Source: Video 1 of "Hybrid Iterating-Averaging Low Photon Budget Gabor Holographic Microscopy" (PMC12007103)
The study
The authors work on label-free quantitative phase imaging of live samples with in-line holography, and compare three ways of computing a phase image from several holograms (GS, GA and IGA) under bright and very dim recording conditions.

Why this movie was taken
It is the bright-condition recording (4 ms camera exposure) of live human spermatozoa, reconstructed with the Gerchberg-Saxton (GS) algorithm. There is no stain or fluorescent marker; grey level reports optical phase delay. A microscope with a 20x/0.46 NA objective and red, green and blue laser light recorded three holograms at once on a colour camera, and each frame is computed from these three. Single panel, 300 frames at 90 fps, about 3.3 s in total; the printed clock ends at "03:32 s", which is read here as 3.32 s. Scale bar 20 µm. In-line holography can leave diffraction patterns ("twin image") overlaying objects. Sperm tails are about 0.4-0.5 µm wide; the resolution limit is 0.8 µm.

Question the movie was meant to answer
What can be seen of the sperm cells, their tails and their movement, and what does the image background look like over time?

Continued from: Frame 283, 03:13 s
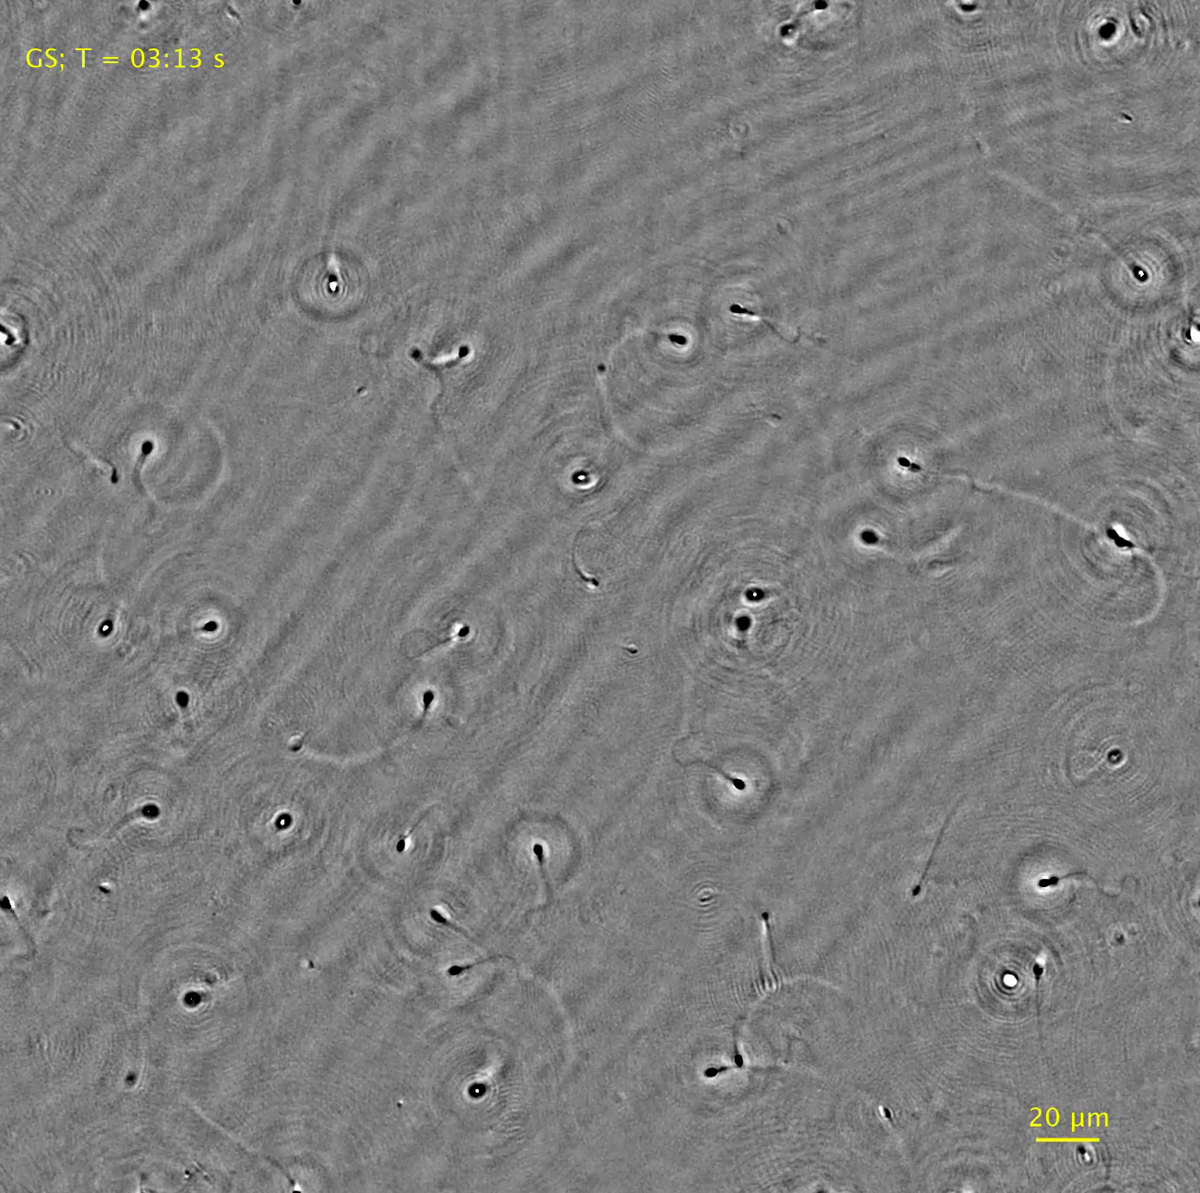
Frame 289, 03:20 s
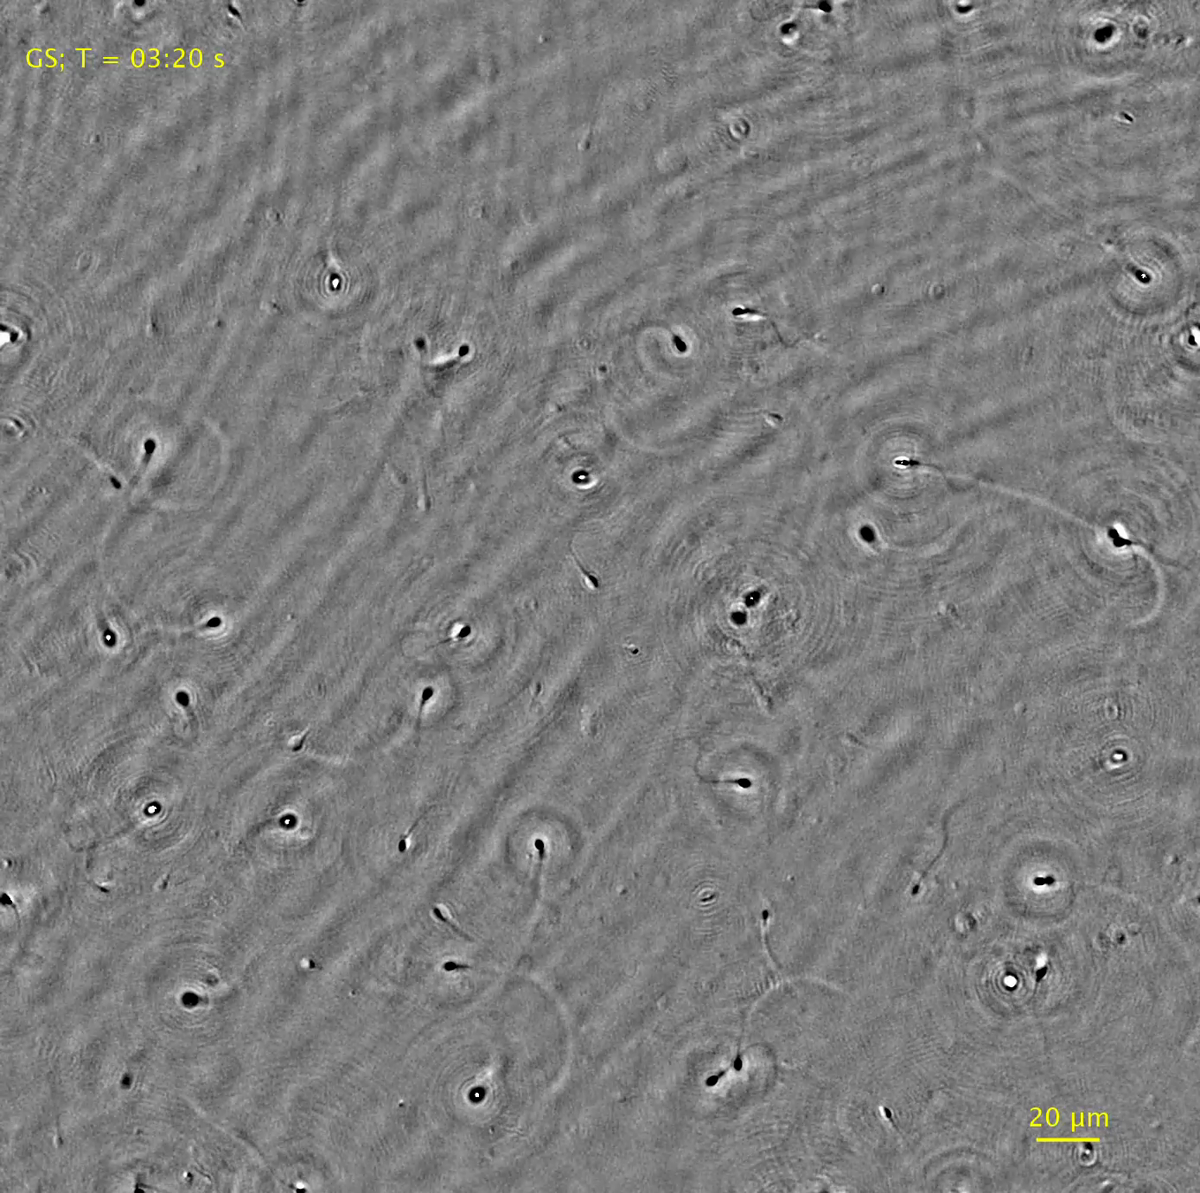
The sperm complete another half beat, with alternating dynein-driven bends still rocking heads more than advancing them. The fast cell right of centre swings from down-right to nearly horizontal by about 3.18 s, advancing only about 2 µm, while the bend behind its head moves outward. It was last this flat at 3.06-3.10 s, so its rhythm stays near 10 Hz. The central circler again yaws the opposite way, back to steeply down-right.

The fixed lower-left head that turned dark returns to a ringed, bright-cored form, so that change was reversible, probably rolling or tilting. The looped central cell straightens its tail with its head fixed. The slow, formerly hooked lower-right sperm's nearly straight flagellum gains an S-shaped bend without head progress.

At the far right, a slowing swimmer now overlaps the head of a fixed cell that lay about 30 µm ahead of it at the start. It advances no further, so it may be caught against it, although overlap in projection does not prove contact.

Bands flare at 3.17 and 3.20 s without interrupting motility.

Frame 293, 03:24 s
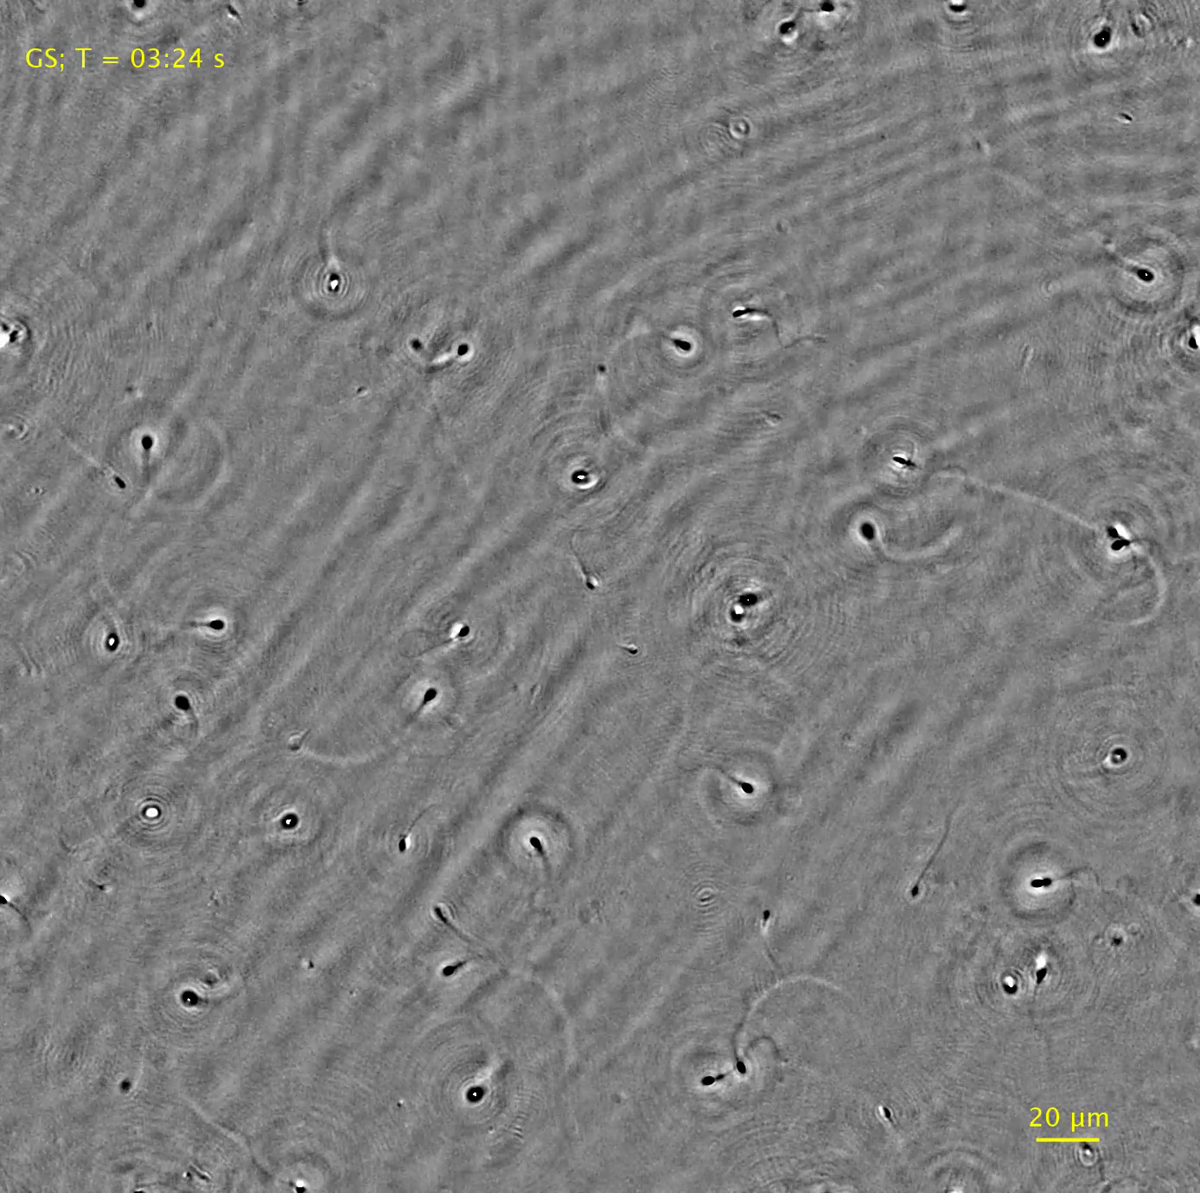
The sperm enter another half beat, and alternating dynein-driven bends again rock the heads more than they advance them. The fast cell right of centre swings progressively from nearly horizontal to down-right within 0.04 s while moving only about 1-2 µm. This reverses the swing that ended near 3.18-3.20 s and fits its roughly 10 Hz rhythm. The central circler yaws the opposite way, from steeply down-right to nearly horizontal, while the leader of the close lower pair returns from down-left to leftward. Above the fast cell, the two converging heads are now only about 6-7 µm apart.

At the lower right, the slow cell's S-shaped flagellum becomes nearly straight again with its head almost fixed, so this cell is now beating without progress. The looped central cell curls its distal tail once more with its head in place, as expected for a tethered but active motor.

The straight strand below the paired heads is absent in the banded last frame, so band strength alone does not decide whether this probable motionless sperm is seen.

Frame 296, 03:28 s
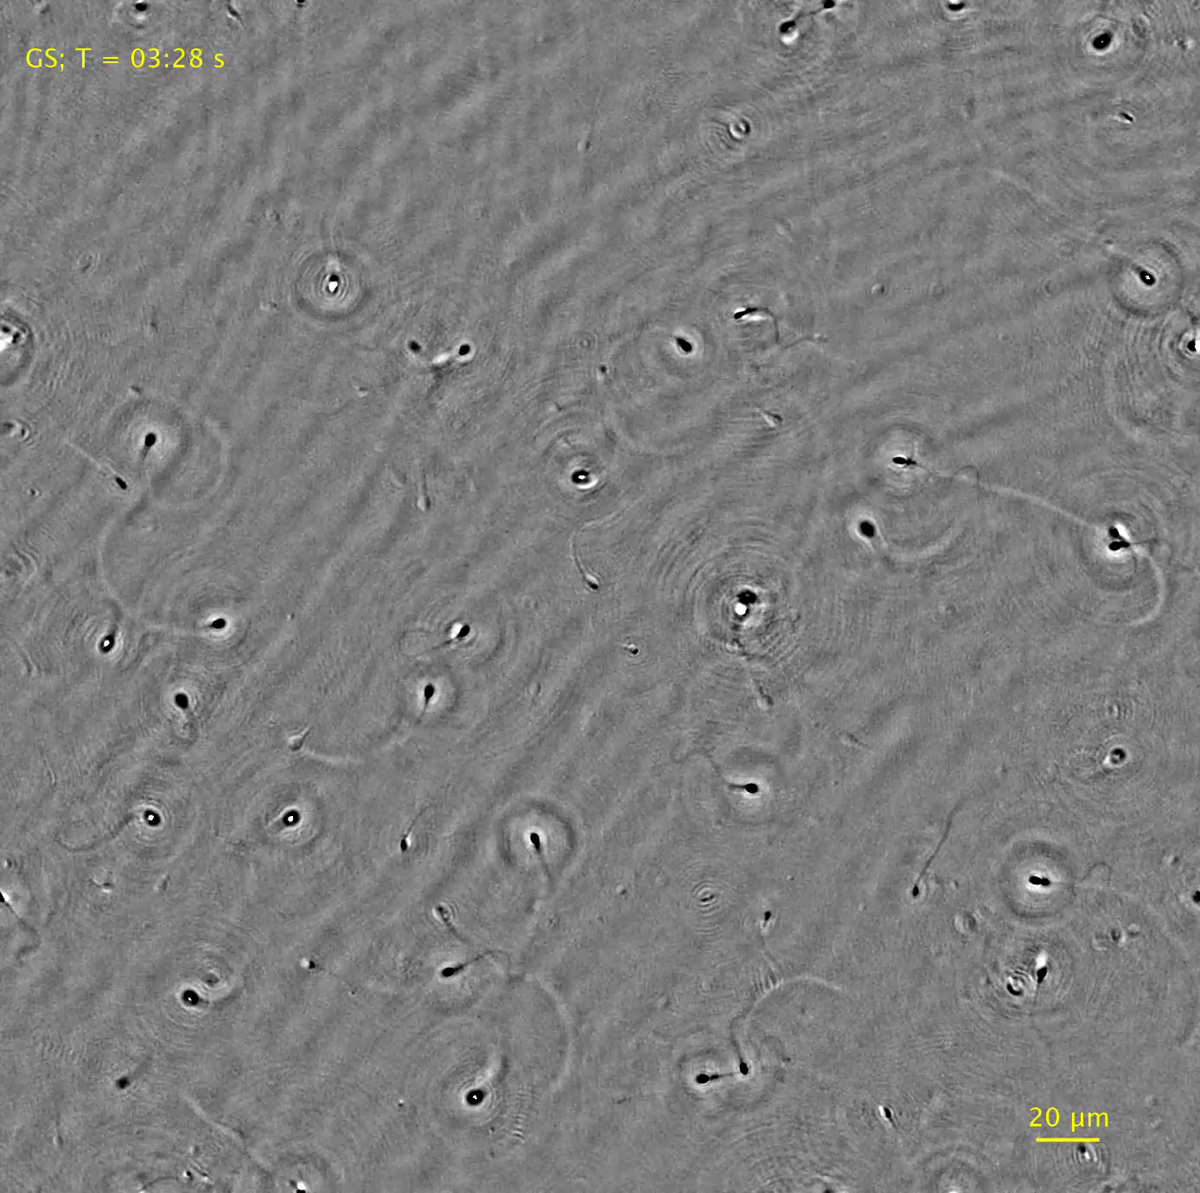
The sperm pass through another half beat, and alternating dynein-driven bends again rock the heads more than they advance the cells. The fast cell right of centre swings from down-right to nearly horizontal while moving under 2 µm, and its flagellum stays bent behind. It was last this flat at 3.18-3.20 s, so its rhythm holds near 10 Hz. The central circler again yaws the opposite way, from nearly horizontal toward steeply down-right.

Above the fast cell, the two converging heads begin to overlap in projection, and the lower one turns from dark to bright-cored with strong rings. Their different focus suggests one is passing above the other, but contact is possible.

The fixed lower-left sperm's bright-cored head turns dark by 3.27-3.28 s, and its curved tail becomes clear. It made the same change near 3.13 s, so repeated rolling or tilting is more likely than a one-off depth change. The looped central cell opens its curled distal tail into a broader arc with its head fixed, so its motor still works against a probable tether.

Short streaks and spots return with the bands at the same sites as before, so they are fixed objects, not arriving cells.

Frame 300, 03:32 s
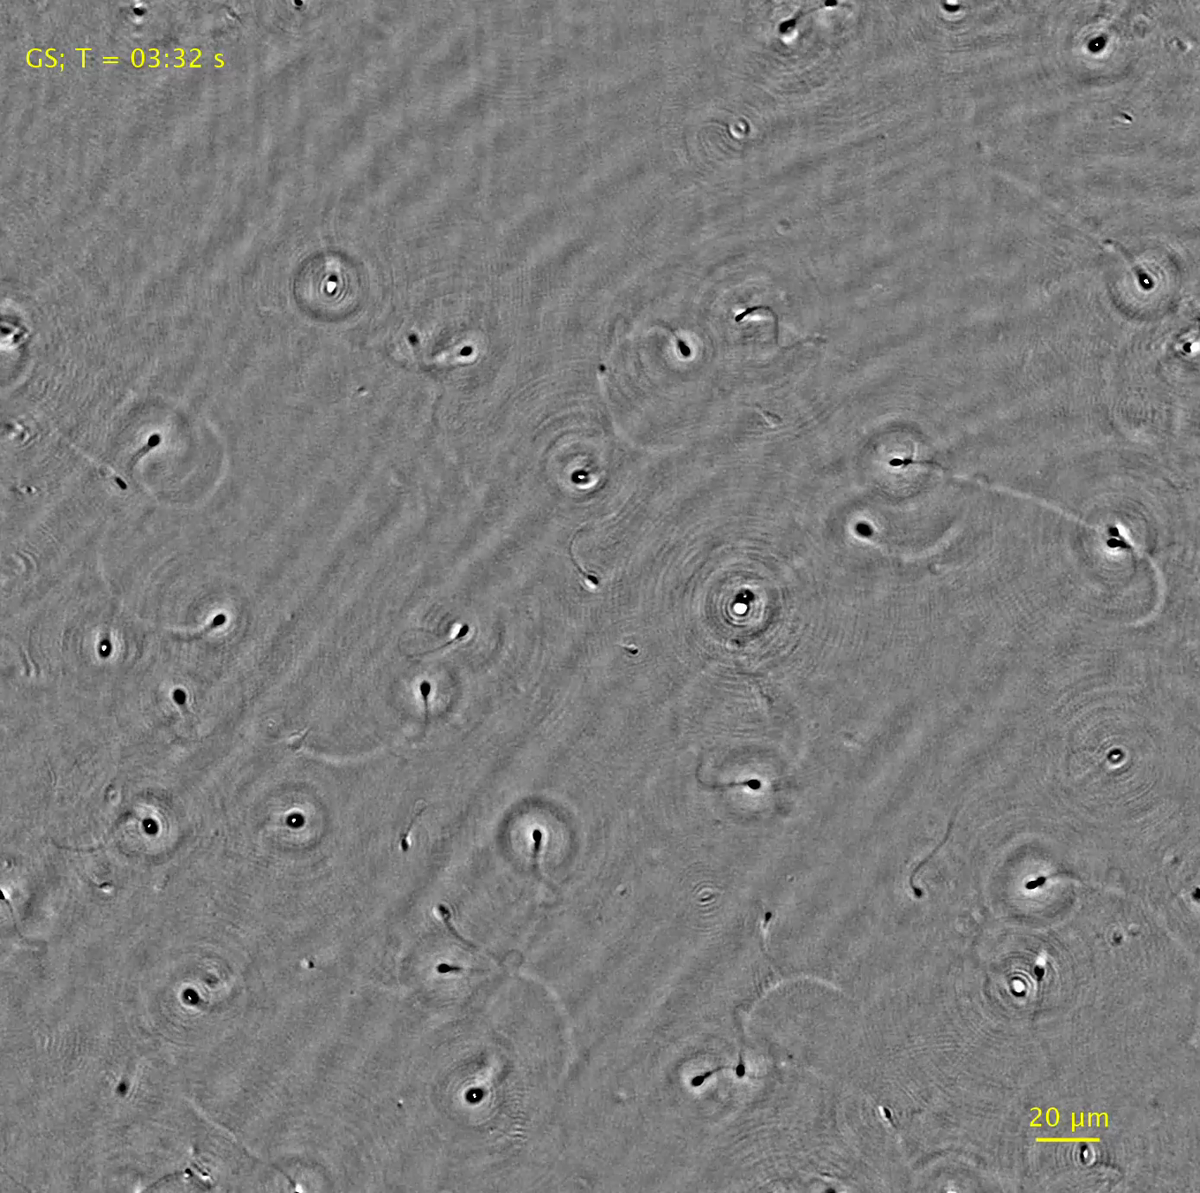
The sperm are still beating as the recording ends, with dynein-driven bends again rocking the heads more than they advance the cells. The fast cell right of centre stays nearly horizontal and moves only about 1 µm, but the bend in its flagellum shifts several micrometres tipward, leaving a straighter proximal stretch. That fits a travelling bend near the turning point of the head's yaw, and the next swing has not begun.

The leader of the close lower pair swings from leftward to down-left while advancing about 2 µm. The left-side circler tilts clockwise, though this could be wobble rather than turning. Above the fast cell, the two converging heads now overlap in projection.

At the lower right, the slow cell's straight flagellum bends again with its head almost fixed. This is the hooked sperm that advanced in strokes earlier, so it is in a stall rather than permanently tethered; its bends come at irregular intervals, so the 0.12 s since the last one at 3.20 s is not a beat frequency.

Bands fade and return between successive frames while waveforms change smoothly, so tails are intermittently masked, not stopping.

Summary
Each sperm turns ATP into motion through axonemal dyneins, which slide microtubules and bend the flagellum; unequal bending curves the path. From 0.42 s, cells swam in different directions while others stayed in place, so flow was not carrying them. The fast cell right of centre averaged about 30 µm/s along its smoothed path and nearly closed a counterclockwise loop about 38 µm across by 3.32 s. The central and left-side circlers turned clockwise.

Its head yawed at about 11 Hz, with little advance per swing. In about 20 swimmers whose side-to-side head rhythm was clear, it lay between 5 and 11 Hz (median about 8 Hz). A looped central cell bent and straightened its tail with its head fixed, so its motor worked but was probably tethered.

The hooked and straight-tailed lower-right sperm are the same cell. It moved about 29 µm in irregular strokes separated by pauses, and was stalled after 2.96 s, so it was not permanently tethered.

Some paths met. By 3.2 s a slowing right-hand swimmer overlapped a fixed head, and by 3.3 s two heads above the fast cell overlapped in projection.

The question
The movie answers partly. Heads, swimming, circling and fixed cells are clear throughout. Tails are visible despite being thinner than the resolution limit, but usually incompletely: one spans roughly 34 µm at 3.10 s, while many out-of-focus heads show little or no tail. Head rhythms can be measured for many cells, full tail waveforms for few.

The background is uneven and unstable. Rings surround defocused heads, and pale arcs, which match the swum paths and are probably averaged-path ghosts, persist from 0.00 s. Diagonal bands flicker, usually for one or two frames, becoming more frequent after 2.65 s and strongest at 3.07-3.17 s. They mask tails without altering swimming. The other two reconstructions of this recording show the same bands, so they come from the recording or shared processing, not from GS alone.

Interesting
First, neighbouring sperm keep opposite turning senses for seconds. Clockwise cells tended to look larger and blurrier (median dark head area about 15 against 9 µm², 11 and 8 cells), which would fit different depths, perhaps opposite chamber walls. The central and left-side circlers do not fit this, so I am confident of the turning, not its cause. Three-dimensional tracking at known heights would test it.

Second, still sperm may be nearly invisible here. Below a swimmer's trailing flagellum at the upper left, a strand ending in a head-shaped spot appears only in some frames, always in place, as at 3.08 and 3.12 s. It is probably a motionless sperm cancelled by background subtraction and exposed when the image jumps by about 0.3 µm. If so, this movie overstates the motile share. Raw holograms without subtraction would settle it.

Third, beating and progress separate. Adhesion could explain the looped cell; irregular dynein control or intermittent sticking could explain the lower-right one. Non-stick chambers and longer recordings would help. A fixed lower-left head also alternates repeatedly and irregularly between bright-cored and dark as its tail bends, most likely by tilting or rolling; depth change remains possible. Refocusing the holograms through depth could decide. Free human sperm roll about eight times a second (PMC8249298), and attachment stopped rolling in tethered mouse sperm (PMC4354980), so tilting is my first guess.

